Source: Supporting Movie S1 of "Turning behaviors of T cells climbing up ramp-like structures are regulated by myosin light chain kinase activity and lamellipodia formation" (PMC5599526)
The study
The authors make transparent polymer (PUA) surfaces with ramp-like steps about 5 µm high, coat them with the adhesion molecule ICAM-1, and film mouse T cells (DO11.10 T cell blasts) crawling on them, to learn how T cells respond to a change in surface height and which parts of the cell machinery are involved.

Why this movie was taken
It is a higher-time-resolution view of a single T cell meeting a ramp-like structure; no inhibitor is mentioned for it. Imaging is differential interference contrast (DIC, greyscale), with no fluorescent marker. The paper says the interface between the lower plane and the ramp is visible in DIC; the vertical line in the frames is presumably this interface, but which side is lower is not stated. A yellow arrow in the first frame points to one cell, presumably the one to follow. Single panel; clock in mm:ss, 00:00 to 02:24 over 73 frames (about 2 s apart). Scale bar 10 µm.

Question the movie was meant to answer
How do the shape, direction and speed of a crawling T cell behave when it meets the ramp-like structure?

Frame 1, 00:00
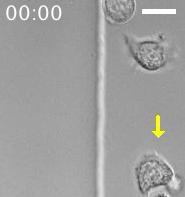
These are activated T cells crawling on ICAM-1, which their integrin LFA-1 grips. In T cells generally, Arp2/3-driven actin polymerisation pushes out a thin lamellipodium at the front, LFA-1 couples the actin flow to the substrate, and myosin II contracts the rear and pulls in the uropod, so the cell glides at roughly 10 µm or more per minute. The experiment asks what this machinery does when the adhesive floor changes height by about 5 µm, half a cell diameter: the front could climb or descend, turn along the edge, or stall. ICAM-1 presumably coats both levels, so a change in behaviour would point to shape rather than a loss of ligand.

The marked cell is already polarised and has not yet met the interface. Its granular body, about 11 µm across, is fringed by a thin, ruffled margin on the side away from its neighbour, while a bright knob at the opposite corner is probably the uropod. It lies roughly 9 µm from the interface, and its heading is only a guess from this shape. A second cell extends a tapered process, front or tail unclear, and a round cell beside the interface looks unpolarised, probably weakly spread. No cell is yet visible across the line.

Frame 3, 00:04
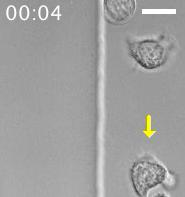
The marked cell is crawling toward the interface, so its heading no longer has to be guessed from shape. Its leading side advances about 1.5 to 2 µm in 4 s and the bright knob follows by a similar amount, which supports reading the knob as the uropod. That is roughly 25 µm/min, fast but plausible for a T cell on ICAM-1, though so short an interval gives only a rough rate. Because front and rear move together, protrusion and rear retraction are probably well coupled. The thin, ruffled margin lies on its flank rather than squarely toward the interface, so the cell may be able to steer to that side. About 7.5 µm of flat floor still separates the cell from the edge, making this its baseline before contact.

The second cell draws in its tapered process with little body displacement, suggesting a retracting tail or abandoned protrusion. The round cell stays put beside the interface.

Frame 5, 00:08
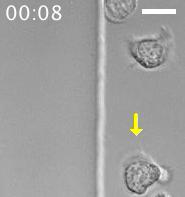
The marked cell keeps crawling toward the interface at a steady pace, still on flat floor. Its leading side and uropod each move about 1.8 µm in 4 s, near 27 µm/min, so rear retraction still keeps up with the front and nothing suggests it has sensed the edge. About 5 to 6 µm separates its granular body from the interface. The thin margin, earlier mainly on the flank, now also curves around toward the interface-facing side, probably because actin assembly is spreading into the direction of travel; the cell may be turning its lamellipodium to lead. The pointed corner beside its neighbour has rounded up, which fits cortical contraction or release of a local attachment as the cell slides away.

The second cell pushes a small ruffled protrusion away from the interface while its body barely moves. This favours its opposite, shrinking process being a tail or abandoned protrusion, though a new front is not yet certain.

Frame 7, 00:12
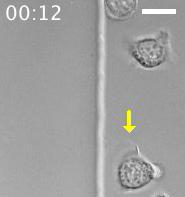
The marked cell continues toward the interface at its baseline speed, with front and uropod each advancing about 1.8 µm in 4 s. Its granular body is now roughly 4 µm from the edge and shows no clear slowing. Its path is slightly oblique: the whole cell also shifts about 1 µm toward the flank bearing the thin margin, supporting the idea that this lamellipodium helps steer. The notch beside its neighbour fills out, leaving a rounder body, probably as cortical tension redistributes the cytoplasm.

Where the lamellipodium meets the rear flank, the faint edge sharpens into a spike about 2.5 µm long. The spike travels with the cell, so it is probably a folding ruffle or a filopodium-like extension rather than a retraction fibre anchored to ICAM-1.

The second cell's ruffle becomes more compact without body displacement, leaving its new front unproven. The round cell's visible edge shifts about 1 µm along the interface, so it may not be fully stationary.

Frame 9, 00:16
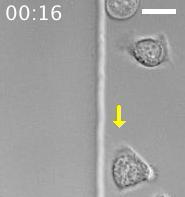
The marked cell is reshaping into a broad-fronted wedge as it closes on the interface, without clear slowing or contact by its granular body. Its leading side gains about 1.8 µm in 4 s and its uropod about 2 µm, still near 27-30 µm/min, leaving roughly 2.4 µm of floor ahead of the body. Granular cytoplasm spreads into the flank behind the thin margin, so the cell widens along the interface while its rear tapers to a more compact uropod. This fits cytoplasm filling new protrusions as myosin II contracts the rear. The flank joining uropod and lamellipodium straightens, probably under cortical tension.

The spike shortens by 00:14 and is gone by 00:16, merging into that flank. Its brief life favours a folding ruffle or a retracting filopodium.

The second cell's ruffle thins while a faint veil extends from its interface-facing side. This weakens the earlier reading of that side as an abandoned tail; the cell's polarity is unresolved.

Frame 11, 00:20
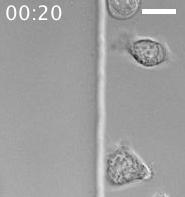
The marked cell's front has all but reached the interface while its rear now lags, so the tight front-rear coupling of the approach is loosening. The leading side gains about 1.7 µm in 4 s, still near 26 µm/min and without braking, leaving about 0.6 µm beside the body. A thin lamellipodium could already be touching the edge, hidden in its bright band. The uropod moves only 0.6-0.9 µm, so the cell lengthens and its tail narrows. Slower LFA-1 release or a pause in myosin II contraction could explain this lag, and it may not be a response to the edge.

The cell also keeps shifting about 1 µm along the interface, toward the flank where the smooth lamellipodium breaks into small ruffles. Its actin front therefore remains active on that side, but a turn is not yet shown.

The second cell's veil spreads toward the interface as its opposite ruffle fades, so this side, earlier called a probable tail, now looks more like its front.

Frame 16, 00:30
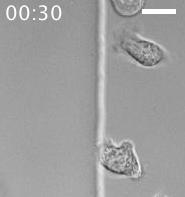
The marked cell meets the interface and begins to swing its motion along it. Its body edge gains only about 1.7 µm toward the line in 10 s, roughly 10 µm/min against 26 before, and overlaps about half of the bright band. Meanwhile the body shifts about 3 µm along the interface, toward the ruffling flank. The uropod advances about 3 µm, so the rear catches up and the cell shortens, making the earlier lag transient.

The flank now works as a front. By 00:22 it sends out a thin lobe away from the interface, which sharpens by 00:24, then fills with granular cytoplasm and broadens. A second lobe grows beside the interface, leaving a notch between them. Actin assembly has probably split between competing sites. A faint disturbance across the line could be a thin probing protrusion. Steering by the edge is plausible, but the flank bias predates contact.

The second cell's granular cytoplasm flows into its interface-facing protrusion, supporting that side as its front. The round cell moves about 1.5 µm, partly away from the interface, so it is not stationary.

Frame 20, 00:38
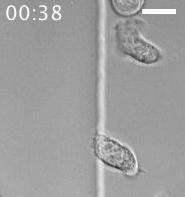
The marked cell resolves its split front and begins to probe past the interface, at the slowest pace so far. The lobe pointing away from the edge shrinks, the notch closes by about 00:34, and the cell becomes a narrower tongue lying obliquely against the line. Meanwhile a thin margin appears beyond the line at 00:32, darkens and broadens by 00:36, and by 00:38 granular cytoplasm has filled in behind it. Actin assembly probably concentrates at the winning front, while myosin-based tension retracts the loser.

The cell as a whole slows to about 13 µm/min, roughly half its approach speed. It moves about 1.2 µm toward the line and 1.3 µm along it in 8 s, so the swing along the interface continues alongside the first probing. From 00:34 a fine process trails the uropod with its tip nearly fixed, probably a retraction fibre still held by LFA-1.

The second cell bends sharply, sending its front about 4 µm along the interface, toward the round cell, without its body reaching the line. T cells here can therefore turn without obvious edge contact.

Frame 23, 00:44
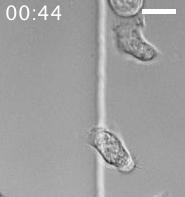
The marked cell probes across the interface with a thin lamellipodium while its bulk stays behind, so crossing is not yet secured. The veil appears beyond the line at 00:40 and, changing shape from frame to frame, reaches about 2 µm past it by 00:44. Its granular body edge hardly advances across. Instead, the front slides nearly 2 µm along the line and the body narrows and rotates toward parallel with it. Actin assembly evidently continues at the front, but the thicker body, probably including the nucleus, may meet more resistance or find weaker grip on the altered slope; edge guidance is possible too, although the earlier drift was in this direction.

The uropod still advances about 1.5 µm, so rear contraction persists. Its fine process moves with it, weakening the fixed retraction-fibre reading.

The second cell pushes ruffles up against the round cell as its tail retracts about 1.5 µm.

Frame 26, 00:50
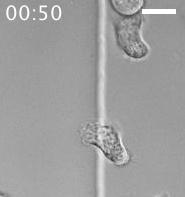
The marked cell now crosses the interface in earnest, making the earlier hesitation transient. Its thin veil spreads farther over the far side by 00:48 and granular cytoplasm enters behind it; by 00:50 granules nearly fill a lobe reaching about 5 µm past the line. Actin assembly probably opened this space, LFA-1 grip stabilised it, and rear contraction helped push cytoplasm in. Most of the body remains behind, so resistance to the nucleus is still possible, although the nucleus cannot be identified here.

The uropod advances roughly 2.5 µm in 6 s, near 25 µm/min, so the rear is back at about its approach speed. The cell bends at the line: its new front points across while its rear stays oblique. The cell as a whole still shifts more along the line, about 2.2 µm, than across it, about 1.5 µm, so guidance along the edge remains open. The front's softer detail fits a different height. The movie's legend describes a cell climbing the ramp, so this lobe is probably moving up, although the frames alone do not show the sign of the height change.

The second cell's ruffles smooth out against the round cell as its tail draws in by about 2 µm.

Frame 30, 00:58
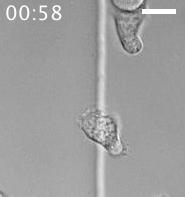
The marked cell stops gaining ground across the interface and turns its front to run along it, straddling the line. Its far-side lobe stays about 6 µm past the line while its front edge shifts roughly 4 µm along it. This turn makes edge guidance more plausible, although the older drift had the same direction. Actin assembly has probably moved to the lobe's side, where a thin, ruffled fringe now leads.

The rear does not stall: the uropod advances about 3.5 µm in 8 s, near 26 µm/min, and narrows to a smooth knob as granules move forward. By 00:58 the far-side lobe is fuller and the bend has filled out into a broad wedge, consistent with myosin II contraction driving cytoplasm forward. Fine threads behind the uropod, clearest at 00:58, are probably retraction fibres or membrane remnants.

The second cell's tail draws in about 2 µm and rounds up, while the round cell touching its front shifts about 1.4 µm ahead of it, possibly pushed.

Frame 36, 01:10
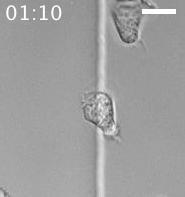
The marked cell now crawls along the interface while straddling it, at about its approach speed. Its front advances roughly 6 µm along the line in 12 s (about 30 µm/min) and its uropod nearly 6 µm, so protrusion and rear contraction are coupled again. Its far-side lobe gains no ground and draws back by about 0.5-1 µm. The motor therefore seems intact and mainly the direction has changed, which strengthens edge guidance. Before contact, drift in this direction was only a minor part of a crosswise path; after contact it grew to match or exceed the crosswise motion, and now it is nearly all of it. One cell still cannot prove the cause.

Actin assembly probably now favours the side facing along the line. The thin fringe there gives way to a smoother, rounded front centred on the line by 01:10, with ruffles persisting at the far-side corner. From 01:06 the uropod wrinkles, probably under contraction; its threads travel with it, so I now doubt they are anchored retraction fibres.

The second cell absorbs its rounded tail, leaving a nearly stationary thread that is a better retraction-fibre candidate.

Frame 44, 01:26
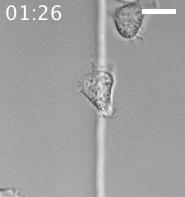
The marked cell keeps migrating along the interface, and its lamellipodium now spans both sides of it. The body front advances about 6 µm and the uropod about 5.5 µm in 16 s, roughly 20-23 µm/min, so following the line has persisted for several more seconds and edge guidance gains support.

The two ends take turns. Until about 01:18 the front runs at nearly 30 µm/min while the uropod lags, stretching the cell. A thin veil then fans out ahead on both sides of the line, the granular body front slows, and the uropod speeds up to about 25 µm/min and shortens the cell. This fits an actin-driven front followed by myosin II-driven rear contraction. The near-side veil withdraws by 01:24, whereas fringes persist ahead and at the far-side corner. Neither side captures the cell, probably because protrusions on both planes compete. The uropod also shifts about 1 µm toward the line.

The second cell's rear rounds and draws in about 1.4 µm; its thread shortens, as expected if a retraction fibre detached.

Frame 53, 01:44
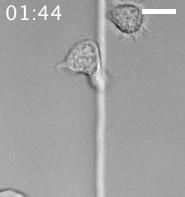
The marked cell now leaves the interface and moves almost wholly onto the far side. Its front still advances about 9 µm along the line in 18 s (near 30 µm/min), so it changes plane without stalling, and from about 01:38 its main motion swings away from the line. The near-side margin holds a corner beyond the line until about 01:38, then withdraws, and by 01:44 the body edge runs along the interface. Probably the far-side lamellipodium wins the competition while near-side LFA-1 contacts release under myosin II tension.

The far-side fringe narrows from about 01:36 into a pointed lateral process whose tip pushes roughly 3 µm farther from the line between 01:38 and 01:44. It is therefore an active protrusion, probably a second actin front beside the smooth rim facing along the line.

The uropod keeps pace but crosses last: from 01:32 it swells into a rounded, blurred knob, and it still overlaps the line at 01:44. The blur suggests it is off the focal plane, and the body's granules also soften and brighten by 01:44, as expected for a change of height; the movie's legend calls it a climb. Edge guidance therefore looks like a detour before crossing.

The second cell draws in its rear by about 1.3 µm, exposing radiating fibres, and extends a point toward the interface.

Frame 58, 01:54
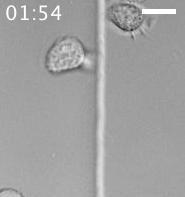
The marked cell turns away from the interface and crawls out onto the far-side surface, so following the edge was a detour before full crossing. Its front gains only about 1 µm along the line, all of it early, while its far-side flank advances roughly 6 µm away from the line in 10 s (about 36 µm/min). It leaves at least as fast as it approached, so contact did not impair the motor.

The lateral process that was already extending from this flank marks the new front: its tip creeps outward while granular cytoplasm fills in behind, absorbing it by 01:52. Actin assembly probably persisted there and took over the lead.

The uropod swings about 6 µm to settle behind the new axis, probably as myosin II contracts the rear and LFA-1 contacts release. It comes off the line last and stays blurred, which fits a tail raised off the surface, though a height difference remains possible.

The second cell draws in its rear by under 1 µm; its point toward the interface blunts.

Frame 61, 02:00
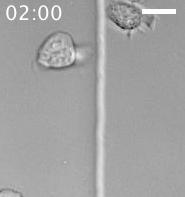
The marked cell has re-established ordinary, coupled migration on the far side, at essentially its approach speed. Its body moves about 2.5 µm farther from the interface in 6 s and drifts just over 1 µm along it, roughly 28 µm/min overall. The faster 36 µm/min during the turn was therefore probably a burst of protrusion at one flank, not lasting acceleration. The angular front rounds into a broad wedge, and a faint fringe appears at its leading corner by 02:00, probably renewed lamellipodial actin assembly.

The bright base of the uropod follows the body by about 3 µm and lines up behind it, whereas its blurred, shadowed tip retreats less from the line, so the tail stretches. Residual LFA-1 attachment near the edge could hold it, as could slow retraction of a tail lifted off the surface.

The second cell shifts by under 1 µm as a rear flap becomes more distinct and some fibres fade. This could be gathered retracting membrane or a new ruffle.

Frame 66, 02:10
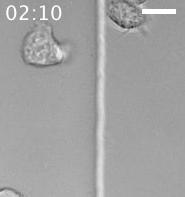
The marked cell keeps migrating away from the interface at its usual speed while its leading protrusion moves to a different flank. Its far edge advances about 4.5 µm in 10 s, near 26 µm/min. At first the thin fringe sits at one leading corner, which broadens by 02:06. A lobe then grows from the opposite flank, roughly parallel to the line, and extends about 2 to 2.5 µm with a ruffled tip by 02:10, while the first corner smooths and draws back. Actin assembly is probably switching between competing sites again, now well clear of the edge, so split fronts do not require the interface. The cell has not yet turned.

The tail's stretch was brief: its blurred tip shortens mostly by 02:04, and the bright base moves about 5.5 µm. This fits release of a last LFA-1 contact or myosin II-driven recoil. The side between uropod and lobe becomes taut and concave, probably under cortical tension.

The second cell's rear flap fades away, favouring retracting membrane over a new ruffle.

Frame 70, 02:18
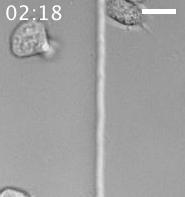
The marked cell now takes the turn its new lobe only proposed at 02:10. Its body moves about 3.5 µm farther from the interface and 2.5 µm along it in 8 s, roughly 30 µm/min, so steering costs little speed. Granular cytoplasm fills the lobe and the concave side straightens, while outward progress of the older front slows after the first few seconds. The opposite flank flattens, then draws inward. Actin assembly has probably shifted toward the lobe, with the older front still active, giving an oblique heading; the lobe's tip is hidden behind the clock.

The uropod's bright base keeps pace, and by 02:18 its blurred tip swings to trail opposite the lobe. The rear is probably realigning by contraction after the front has chosen a direction, as it did after the crossing.

The second cell draws in its rear by about 1 µm, leaving a thin thread that is probably a retraction fibre. A third cell on the far side advances about 2 µm toward the interface.

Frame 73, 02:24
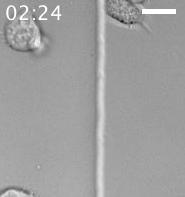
The marked cell ends the movie still migrating normally on the far side, on the oblique heading set by its new lobe. Its body moves about 1.8 µm farther from the interface and about 2 µm along it in 6 s, near 27 µm/min, and the uropod base keeps pace. The outline rounds as the sides beside the uropod fill out and the blurred tail tucks closer to the body, probably through myosin II contraction. A faint fringe appears beyond the flank farthest from the line by 02:22-02:24, suggesting that actin assembly persists or resumes at the older front rather than passing wholly to the lobe.

The second cell draws in its rear by about 0.6 µm while its thread's tip stays nearly fixed, supporting a retraction fibre.

Overall, this cell slowed to about half speed for some 15 s after contact, followed the edge, then crossed and left at or slightly above its approach speed. The interface thus mainly altered direction and shape. Later turning well away from the line suggests that part of this steering may be intrinsic, although the slope of the far-side surface is not visible and could contribute.

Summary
T cells crawl by coupling three activities: Arp2/3-driven actin protrusion at the front, LFA-1 grip on ICAM-1, and myosin II contraction of the rear. None is labelled here, so their roles are inferred from shape and motion. In the study's companion movie of a climbing cell with MLC-GFP, myosin light chain stays concentrated toward the rear throughout the crossing, as it does in the cell filmed on a flat surface, which supports this reading.

The marked cell approached over flat floor at about 26 µm/min (00:00-00:20), with uropod and front mostly in step. At contact its front slowed to 10-15 µm/min toward the line and split into competing lobes; one won by about 00:34 (00:20-00:38). A thin lamellipodium probed across first (00:32-00:44), then granular cytoplasm followed (00:44-00:50). Rather than continuing straight over, the cell straddled the interface and travelled along it at roughly 20-30 µm/min (00:50-01:44), shifting onto the far side mostly after 01:36, uropod last. A lateral protrusion on the far side became its new front (01:38-01:52), and it left the line at about 35 µm/min. It then migrated at 25-33 µm/min until 02:24, turning once more well away from the line. Rear retraction recovered after each lag, so the motility machinery kept working throughout.

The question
Partly answered. Shape: the compact wedge (00:20) became a bent cell straddling the line (00:50), then rounded again on the far side (01:54). Direction: a mostly crosswise path turned along the interface from first contact, for about 33 µm in all, some 25 µm of it after the front had crossed (00:20-01:54). Speed: the whole cell fell to about 13 µm/min, half its approach speed, around 00:30-00:40, but regained that speed by 00:50 and kept it while following the edge and after leaving it (02:24).

The movie's legend calls this a climb, so the cell presumably went from the lower plane onto the ramp; the frames alone show blur and texture changes but not the sign of the height change. Nor do they prove that the edge caused the turn, since a weaker drift in that direction preceded contact, and this is one cell without a matched flat control or molecular label.

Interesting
1. The thin lamellipodium crossed several seconds before most of the granular body (00:32-00:50). The nucleus or cortex may limit crossing. In the MLC-GFP companion movie a thin, myosin-poor front also crosses first, and the dim round zone, probably the nucleus, follows with the myosin-rich rear behind it. Fairly sure of the delay, unsure of the cause; a nuclear dye with LifeAct-GFP, repeated under partial myosin II inhibition, would separate nuclear position from protrusion.

2. The front repeatedly split and switched flanks, at the edge (00:22-00:34), on leaving it (01:38-01:52) and well away from it (02:06-02:18). Steering could be intrinsic competition between actin sites that topography merely biases, though the slope of the far side may also act. Fairly sure of the switching; comparing its rate and direction on flat and ramped ICAM-1 with an Arp2/3 or Rac activity reporter would test the bias.

3. The uropod crossed last and became blurred (01:32-01:54), staying so well away from the line (02:24). It may be lifted off the surface and poorly attached, though a focal-plane difference is an alternative. A bright knob with a soft halo was already present on the near side (00:00-00:12), so a raised uropod need not be a response to the step. Low to moderate confidence; confocal z-stacks of membrane dye, with interference reflection on flat regions and LFA-1 labelling, would show height and contact.

